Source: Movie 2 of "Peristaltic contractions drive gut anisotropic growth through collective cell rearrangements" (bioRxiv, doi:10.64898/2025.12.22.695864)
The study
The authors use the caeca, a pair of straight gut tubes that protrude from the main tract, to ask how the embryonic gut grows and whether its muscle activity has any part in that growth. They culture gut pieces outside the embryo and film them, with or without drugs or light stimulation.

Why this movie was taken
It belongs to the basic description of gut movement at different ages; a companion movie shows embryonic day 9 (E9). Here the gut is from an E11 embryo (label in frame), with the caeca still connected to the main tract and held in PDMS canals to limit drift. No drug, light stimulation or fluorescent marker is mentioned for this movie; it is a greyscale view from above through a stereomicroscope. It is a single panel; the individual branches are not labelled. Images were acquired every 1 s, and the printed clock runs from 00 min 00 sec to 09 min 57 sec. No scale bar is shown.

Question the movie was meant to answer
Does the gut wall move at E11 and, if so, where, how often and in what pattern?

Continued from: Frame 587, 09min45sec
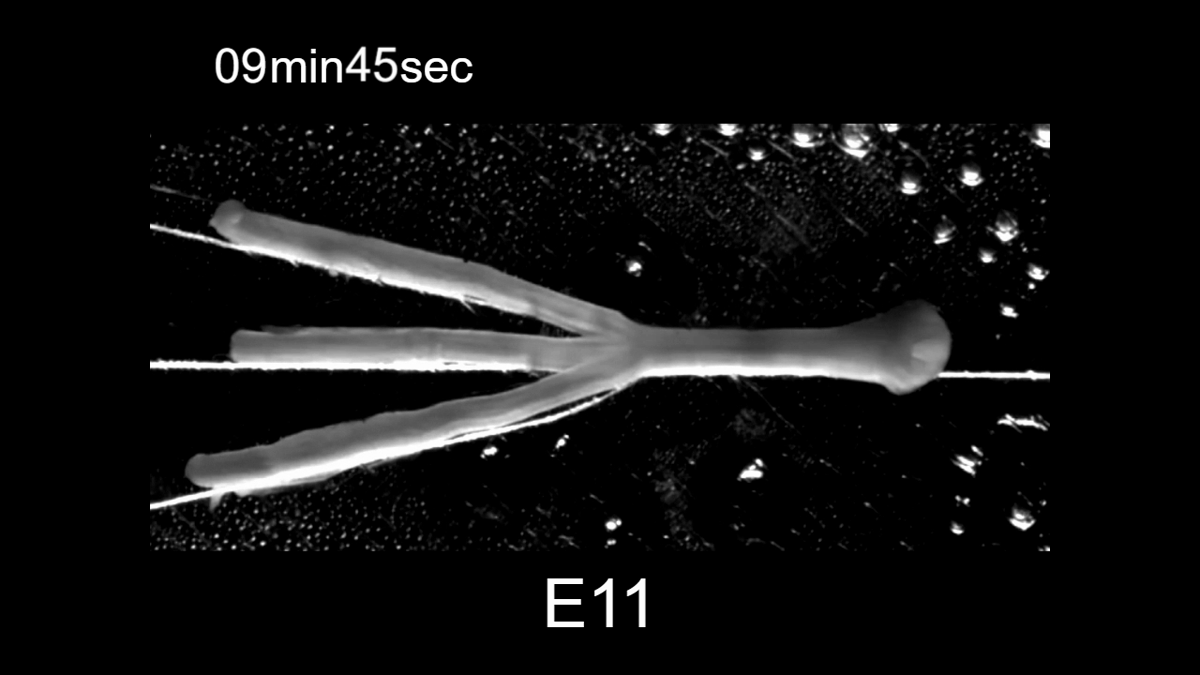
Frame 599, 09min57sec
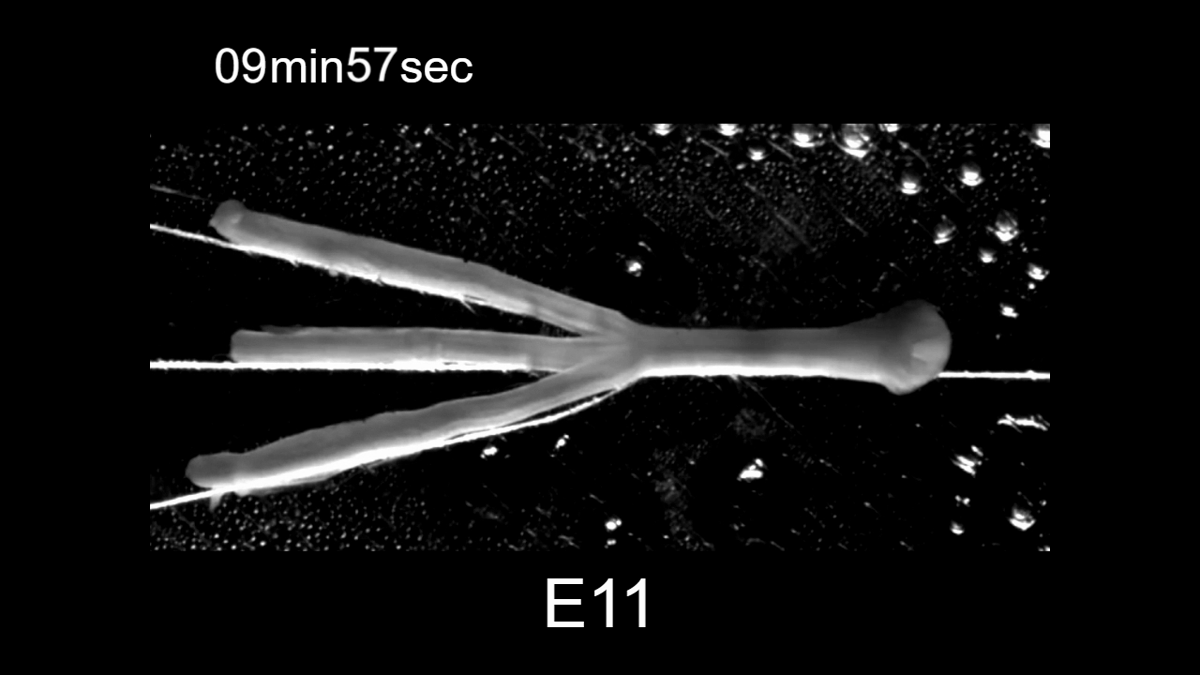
The second caecum ends the recording with its latest constriction about to reach the blind tip. The pale, narrowed front moves steadily outward, and by 09:57 a shallow neck separates it from a short, dark, rounded end segment, which has not yet been pushed outward. Behind it the wall widens again, probably as circular muscle relaxes, and no further front follows: the notch near mid-tube is a fixed feature of the wall. The probable ileum, the folded-tip caecum and the hindgut stay quiet.

Over ten minutes, the E11 gut thus contracts without any mentioned stimulus. In both caeca most waves start at the junction end, often in bursts a few seconds apart with pauses of up to about 90 seconds, and run toward the tip. Others start distally, run back and cancel with oncoming waves. The ileum contracts at several sites, and the hindgut shows only shallow bands and thrusts of its flared end. Different timing among branches suggests local initiation, probably myogenic, though nothing here tests a neural contribution.

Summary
The E11 gut contracts without any mentioned stimulus, probably because coupled circular smooth muscle cells excite one another and squeeze the tube in rings, thinning and lengthening it. One caecum is active from the first frame: a front reaches its tip by about 00:38, after which the tip folds. Around 01:45 to 02:15 fronts from its tip and its junction end converge and stop. Another front reaches the tip near 03:14; later ones die partway, and it is quiet after about 05:35.

The other caecum is quiet until about 03:47, then becomes the most active branch. Rings start at its junction end and reach the distal neck near 04:37, 04:46, 05:19, 06:25, 06:46 and 08:09; another has almost arrived at 09:57. Twice, near 05:19 and 08:07, a ring starts in the distal wall and splits, and the half running back collides with an outward wave near mid-tube (05:36, 08:32); both vanish. Muscle relaxes behind each front.

The probable ileum contracts near its cut end (01:40, 05:18, 08:00), from mid-segment (02:52), from its outer part (04:20) and at its base, and moves one slow contraction from mid-segment to the junction (05:53 to about 07:45). The hindgut never measurably narrows, but its flared end thrusts in and out during three periods before 05:00, and faint bands travel along its wall.

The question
Yes, the wall moves, and in a peristaltic pattern in both caeca. Most caecal waves run from the junction end to the tip, but some run from the distal part toward the junction. About 14 fronts start at the junction end in each caecum, in bursts roughly 5 to 10 seconds apart separated by pauses of 20 to nearly 90 seconds. Many fade: only seven cross the middle of the second caecum, and two more are lost there by collision.

The ileum contracts sporadically, sometimes spreading toward the cut end, sometimes toward the junction. In the hindgut, flared-end pulses come about every 7 to 13 seconds within bursts, but no ring is resolved. In other work at E12, cloacal contractions are coupled to hindgut waves [PMC8874353]; whether that happens here is not shown. One gut cannot give a typical rate, and without a scale bar no absolute speed is available.

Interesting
1. Distal rings appear about ten seconds behind a passing wave (05:19, 08:07), send one front each way, and the reversed front annihilates with the next outward wave. Muscle just recovering its excitability may fire by itself. Confidence in the collisions is high, in the cause low. Other work finds latent rhythm all along the caecum, normally suppressed by faster regions [PMC11903454]; calcium imaging of isolated distal pieces would test it here.

2. The two caeca change roles. After 03:14, leading fronts in the folded-tip caecum stop ever closer to the junction (about 03:35, 04:18, 04:42, 05:21), then cease, while the other fires repeatedly. Falling excitability, the fold, damage or canal friction could explain this. The difference is certain, its cause is not. Recording many pairs, before and after separation from the trunk, would help.

3. The ileum's contraction after 05:53 creeps to the junction over more than a minute, several times slower than caecal waves, and never spreads to the cut end, although that end contracts separately at other times. This suggests several initiation sites and one-way conduction. Confidence is moderate; the cut could be a trigger.

4. The second caecum stays two to three per cent longer once waves begin, partly shortening in its quiet spell near 07:25, whereas the ileum ends slightly shorter. Sustained tone is more likely than growth within minutes. Blocking contraction would show whether it reverses.

